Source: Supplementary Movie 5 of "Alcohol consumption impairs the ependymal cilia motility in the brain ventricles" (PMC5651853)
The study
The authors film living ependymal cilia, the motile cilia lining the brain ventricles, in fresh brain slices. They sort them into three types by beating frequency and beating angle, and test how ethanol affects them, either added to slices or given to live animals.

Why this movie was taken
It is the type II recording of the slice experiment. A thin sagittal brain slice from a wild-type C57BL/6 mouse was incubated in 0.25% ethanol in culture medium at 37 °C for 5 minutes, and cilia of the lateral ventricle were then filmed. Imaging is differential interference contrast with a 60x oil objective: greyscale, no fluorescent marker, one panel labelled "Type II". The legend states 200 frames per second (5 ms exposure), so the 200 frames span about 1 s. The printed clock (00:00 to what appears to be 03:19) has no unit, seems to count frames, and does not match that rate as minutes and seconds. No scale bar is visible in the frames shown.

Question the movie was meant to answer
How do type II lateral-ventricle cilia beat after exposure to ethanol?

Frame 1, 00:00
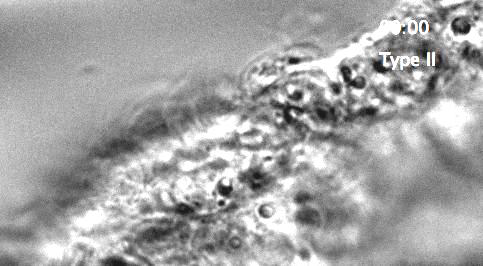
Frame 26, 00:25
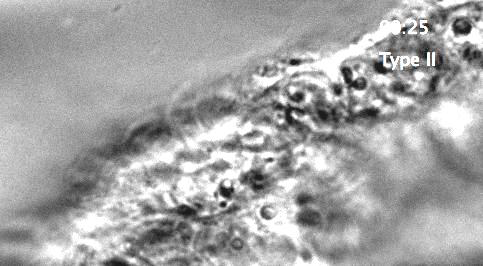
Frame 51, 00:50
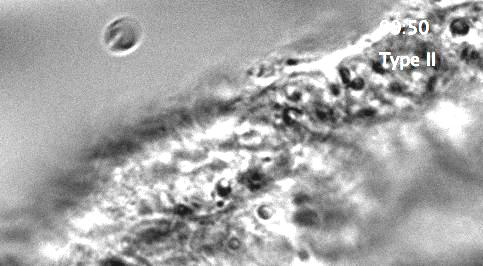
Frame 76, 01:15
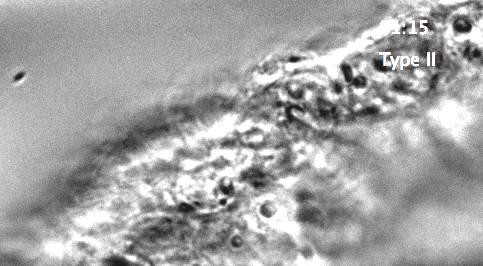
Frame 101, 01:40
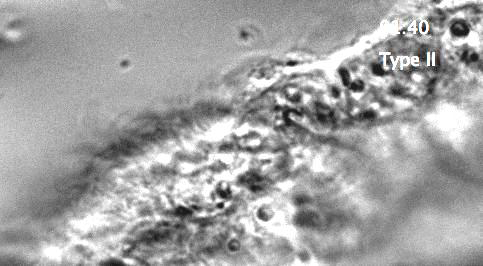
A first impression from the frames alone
Two ciliary rhythms on one wall, in a ratio close to 2:1. Seen: the notes count 21 shoulder sweeps, one per about 9.6 frames, while shafts low on the slope stand out about once per 20 frames, less evenly. Inference: independent slowing need not give a near-doubling. The slow group may respond to every second cycle of its fast neighbours through the fluid (subharmonic entrainment), or make alternate strong and weak strokes so that only every second one is visible. Local damage, differing cell state or a chance ratio are the simpler explanations. If alternate strokes were lost, a frequency score would record halving although the dynein clock was unchanged, which matters for an ethanol study.

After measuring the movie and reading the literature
Two unlinked beating rhythms on one brain wall
In one one-second film, two patches of cilia on the same ventricle wall beat at about 21 and 10 times a second, and their timing slips over the second, so there is no sign that the slow patch follows every second beat of the fast one.

First, the limits. The tests that would settle the cause, the same patch before and after ethanol and a longer film, cannot be run on these files. Phase was tested on one pair of patches in one movie, holding about nine slow cycles.

The rhythms themselves are real. The whole image shakes by one to two pixels, but at about 69-100 Hz, far from either rhythm. With the tissue registered, the shoulder beats at 21 Hz and the low slope at 10 Hz, with a stretch between where neither stands out. Kymographs show the strokes: one per about 9.5 frames on the shoulder, one per about 20, unevenly, on the slope. The first reader's 21 sweeps is right; the slope gives 9.

A follower should keep a fixed phase to its leader. Here the 2:1 phase difference slips by about one and a half fast cycles, and the ratio is 2.13 over frames 10-190 and about 2.25 over frames 10-140. Locking strength is 0.22, below the median of shifted surrogates (0.40). The test can see locking: halves of the same patch score 0.97-0.98, and an injected locked rhythm scores 0.98. Sustained entrainment is refuted. Against my reading, the phase holds nearly still around frames 45-75 and the best 60-frame window reaches 0.79, with no null made for windows. Intermittent locking stays open.

The slope has a weak 19-20 Hz component, which the reader proposed as a test. It is tied to the slope's own 10 Hz beat (0.88), not to the shoulder (0.26). An asymmetric stroke produces that; alternate weak strokes could too. The kymograph shows one excursion per cycle, which favours the former. Shoulder troughs alternate somewhat in size (correlation -0.41), but peaks do not (-0.16), and no half-frequency power rises above background.

None of 5 other movies repeats the 10/21 Hz pair. Two of 5, control Movie 2 and ethanol Movie 6, contain several local frequencies, though I did not tie these to individual shafts; three show no clear patches. Whether mixed rhythms depend on ethanol is therefore undecided.

The source paper counts beats by eye and plots a type II ethanol mean of about 29 Hz; it does not report two rhythms in one field. The nearest paper, on zebrafish nose and brain, already describes frequency patches with only local synchrony. A commentary notes that slice ageing could slow cilia.

My reading: two independent patches with a chance ratio near 2, one new example of a known kind. In this movie, one number would hide a twofold spread. Why the slope is slower is untested.

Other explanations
(1) Subharmonic entrainment through fluid, about 0.05, including brief or intermittent locking. For: ratio near 2; phase plateau, best window R=0.79. Against: full-record R=0.22 below the surrogate median; an injected lock is detected at 0.98. Sustained locking is refuted; intermittent locking is not. (2) Alternate strong and weak strokes of an unchanged 20 Hz clock on the slope, about 0.07. For: 19-20 Hz component at 13-16% of the 10 Hz power, locked to 10 Hz, as alternation would also give. Against: one excursion per about 20 frames in the kymograph (one movie, by eye); an asymmetric stroke gives the same harmonic, as does the shoulder's 42 Hz (R=0.97). On the shoulder itself, trough sizes show some alternation from stroke to stroke (lag-1 correlation -0.41, n=21) but peaks do not (-0.16), even/odd means are 89/91 and 151/165, and power at 10-11 Hz (0.054, 0.038) is at background (0.048). (3) Stage vibration or drift, below 0.02. (4) Out-of-focus cilia or drifting debris as the sole source of the slope rhythm, below 0.03: the 10 Hz peak is narrow and two slope segments keep phase (R=0.97).

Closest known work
Nearest: PMC9940908 (opened, passages): zebrafish nose and adult brain tela choroidea; beat frequency is organised in patches and synchrony is limited to about 20-30 um. Same: coherent patches of different frequency without global synchrony. Left as new here: only a single mouse lateral-ventricle slice example under ethanol with a failed 2:1 locking test. PMC9178357 (opened, passages): mouse airway and ependymal samples span 4-52 Hz, so 10 and 21 Hz are within range. PMC3626944 (opened, passages): 0.1-1% ethanol gave no significant change in rat ependymal beat frequency. PMC6945116 (opened, passages): commentary; falling slice viability could explain the slowing. PMC5651853: source. One search for 2:1 entrainment of cilia returned no cilia paper, which is weak evidence of absence.

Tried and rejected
Unregistered frequency map, dominated by shake. Registration failed once, rewritten. First batch over other movies returned nothing, rerun in checks. Other ratios (13:6, 15:7, 17:8, 9:4) also gave no lock, R 0.15-0.24. Six filter-band choices gave R 0.17-0.27 over frames 10-190. A 7 Hz bin in tissue tiles lies at the search edge and was not interpreted.

